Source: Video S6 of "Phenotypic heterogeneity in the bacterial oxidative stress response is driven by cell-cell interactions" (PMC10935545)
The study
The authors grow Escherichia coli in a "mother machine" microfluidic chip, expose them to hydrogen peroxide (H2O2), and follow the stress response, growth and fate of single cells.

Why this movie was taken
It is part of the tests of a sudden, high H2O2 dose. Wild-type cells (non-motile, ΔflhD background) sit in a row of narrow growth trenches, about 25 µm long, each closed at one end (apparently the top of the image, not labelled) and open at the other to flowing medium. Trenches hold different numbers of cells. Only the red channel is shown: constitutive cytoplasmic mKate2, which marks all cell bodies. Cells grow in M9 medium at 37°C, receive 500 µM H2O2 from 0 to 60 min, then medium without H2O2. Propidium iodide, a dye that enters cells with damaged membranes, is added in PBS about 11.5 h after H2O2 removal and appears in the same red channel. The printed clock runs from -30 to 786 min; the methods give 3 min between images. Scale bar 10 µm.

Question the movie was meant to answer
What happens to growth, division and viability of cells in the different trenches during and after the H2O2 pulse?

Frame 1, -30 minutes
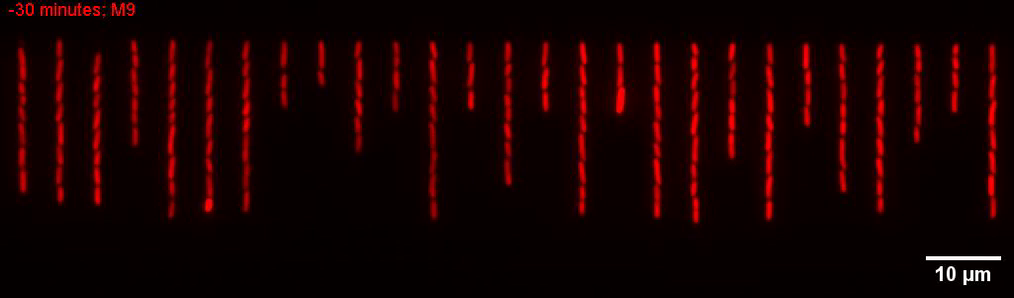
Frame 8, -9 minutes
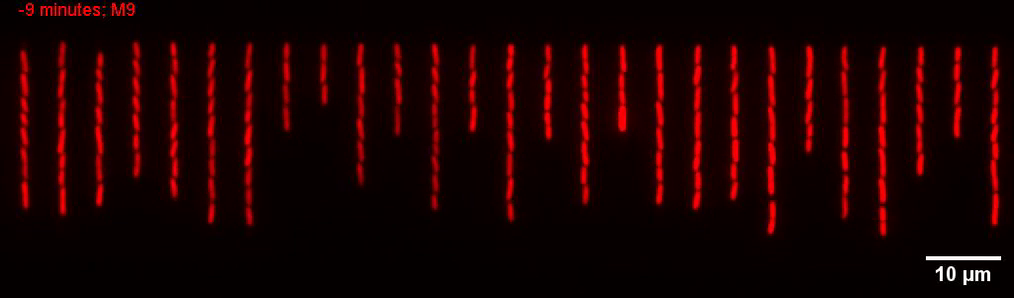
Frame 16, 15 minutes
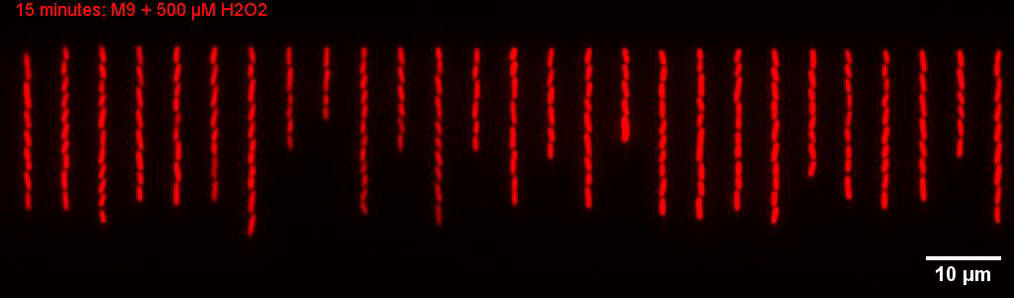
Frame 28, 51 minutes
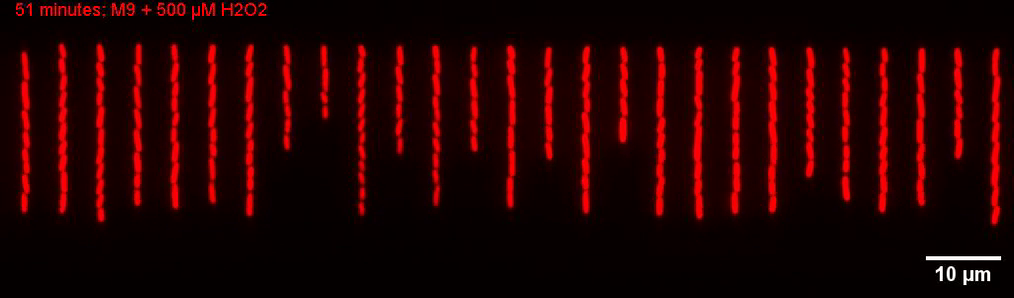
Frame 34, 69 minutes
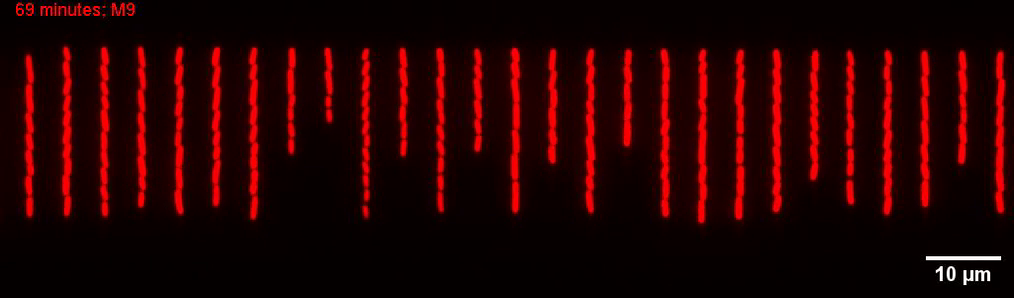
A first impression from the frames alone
The only short lineage that survived is the one that carried an abnormal, wide, bright, barely growing cell at its mouth before H2O2 arrived. Frames: the wide, bright outermost cell that barely elongates at -30 to -9 min and the partly filled recovery sit in the same trench, following the row order through the movie. None of the other 7 shorter files carries such an obvious cell, and none regrew. Inference: this pre-arrested sibling may have acted as a plug, an unusually strong scavenger or a diffusion barrier in front of the deep cell. Alternatively, the whole lineage may have been in a pre-stressed, high-defence state. From established work, slow-growing E. coli often have higher RpoS, which induces the catalase KatE. The notes record both facts but never link them. One case may be coincidence.

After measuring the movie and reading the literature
Odd cell beside a lucky surviving lineage
One of the two bacterial lineages (of 27) that regrew after a lethal peroxide pulse sat behind an unusually wide, non-growing sister, but this is a single case, and chance or a slow-growing deepest cell could explain its survival without any help from the odd cell.

No test available here can show that the odd cell caused survival: the movie holds one such cell, and none of the four other movies opened repeats the 500 µM step. What can be checked is whether the two facts are real and belong together. They do. File 17 of 27 keeps its place throughout. Its outermost cell is 7.9 px wide before treatment, while the other 26 lie between 5.6 and 6.3 px. It stays 28-30 px long from -27 to 0 min, whereas outermost cells of the 11 other partly filled files measured all lengthen.

After the pulse, 2 of 27 files regrow. Their deep red signal falls to 0.55 and 0.65 of its earlier value, as expected when growing cells dilute it; the other 25 stay at 0.94-1.00. One is file 17, the only one of eight short files to recover. The other, file 5, is full and had a normal end cell.

Chance is an adequate account. The published step-treatment curve, read by eye with my counts, predicts 0.27 survivors among the short files and a 24% chance of at least one. Given one, it would be file 17 about 9-12.5% of the time. Against this, file 17 had only about 4 barrier cells and was individually unlikely to survive.

The recheck strengthened one rival. Pooled deep growth in file 17 is ordinary (0.98 /h), but its closed-end cell is 6th slowest of 27, and that of file 5 is 7th. Slow growth before H2O2 is known to predict a cell's own survival (PMC6297224). Yet none of the five files with slower closed-end cells regrew, so this too is unproven.

Barrier mass is mildly favourable: weighted by width, file 17 ranks second of the eight short files, but five files with more did not regrow. A passive plug is unlikely, since fixed cells gave no protection at 100 µM (Fig. S4). Geometry does not favour a wide cell either, because at fixed barrier volume the paper links protection to more surface (Fig. 3F). Strong active scavenging by an arrested cell is not excluded, but no enzyme or stress reporter is shown. In mmc2 the nearest proxy gave correlations that changed sign.

The paper marks both regrowing trenches (Fig. S5B) and explains survival by barrier number; in what I read it does not mention the wide cell. What remains new is one unexplained coincidence, 1 of 27 files, inside a known barrier-cell effect.

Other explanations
1. The deepest cell was itself in a slow, better defended state, independent of the wide cell (about 18%). For: both survivors are 6th and 7th slowest of 27; in PMC6297224 slow growth and RpoS before H2O2 predict a cell's own survival. Against: 0 of the 5 files with slower closed-end cells (6, 13, 16, 18, 22) regrew; the 30-min pixel-limited rates carry a spread of 0.18 /h; pooled deep growth in file 17 is above median; no RpoS reporter. A lineage-wide slow state that also includes the arrested sister is a sub-case, not separable here.

2. Unusually strong active scavenging by the arrested cell (about 8%). For: live barrier cells lower local H2O2 by about 32% each. Against: at fixed barrier volume, the deep stress response rises as surface-to-volume falls (Fig. 3F), and a wide cell has less surface per volume. No enzyme reporter.

3. More barrier mass (about 5%). Width-squared weighting gives file 17 about 117 px. That is second of the eight short files (others 67-105, and 121 for file 22), so it is mildly in favour; this corrects my first draft. Against: file 22 (121) and files 4, 10, 20 and 25 (145-173) did not regrow.

4. Passive plug (about 2%). Against: fixed cells do not protect at 100 µM (Fig. S4G,H); file 17 stopped growing as H2O2 arrived. Not tested at 500 µM.

5. Row slip or saturation artefact (below 2%): checks.

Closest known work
PMC10935545 (opened; nearest). Same: barrier-cell number and shape set a deep cell's fate or response. Differs: no pre-arrested wide barrier cell is described; its shape effect is a reporter result at 100 µM and favours surface area. What is left as new is one anecdote, 1 of 27 files.

PMC6297224 (opened). Same: E. coli in a mother machine with an H2O2 pulse; slow growth and RpoS predict a cell's own survival. Differs: no protection of a cell by an arrested neighbour in the passages read.

PMC10447567 (not opened; abstract opening). A biofilm model in which dead biomass neutralises H2O2.

PMC6698664 (not opened; abstract opening). Bulk growth arrest and recovery after H2O2.

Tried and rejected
Outermost width against deep PgrxA-CFP in mmc2: rho -0.68 at 27 min (26 files); with another threshold and one sparse file dropped, -0.44 at 27 min, +0.60 at 54 min, near 0 later; early width against averaged deep signal -0.29, p 0.17. The -0.68 and -0.44 point in the favourable direction, but the sign reverses, brightness inflates width and pixels saturate, so none is used.

"The lineage was not slow", as first drafted: narrowed, because the closed-end cell ranks 6th slowest. "No larger than files 15 and 26", as first drafted: withdrawn (117 against 105 and 104).

mmc3 and mmc6 were only viewed; mmc8 was opened but not analysed.

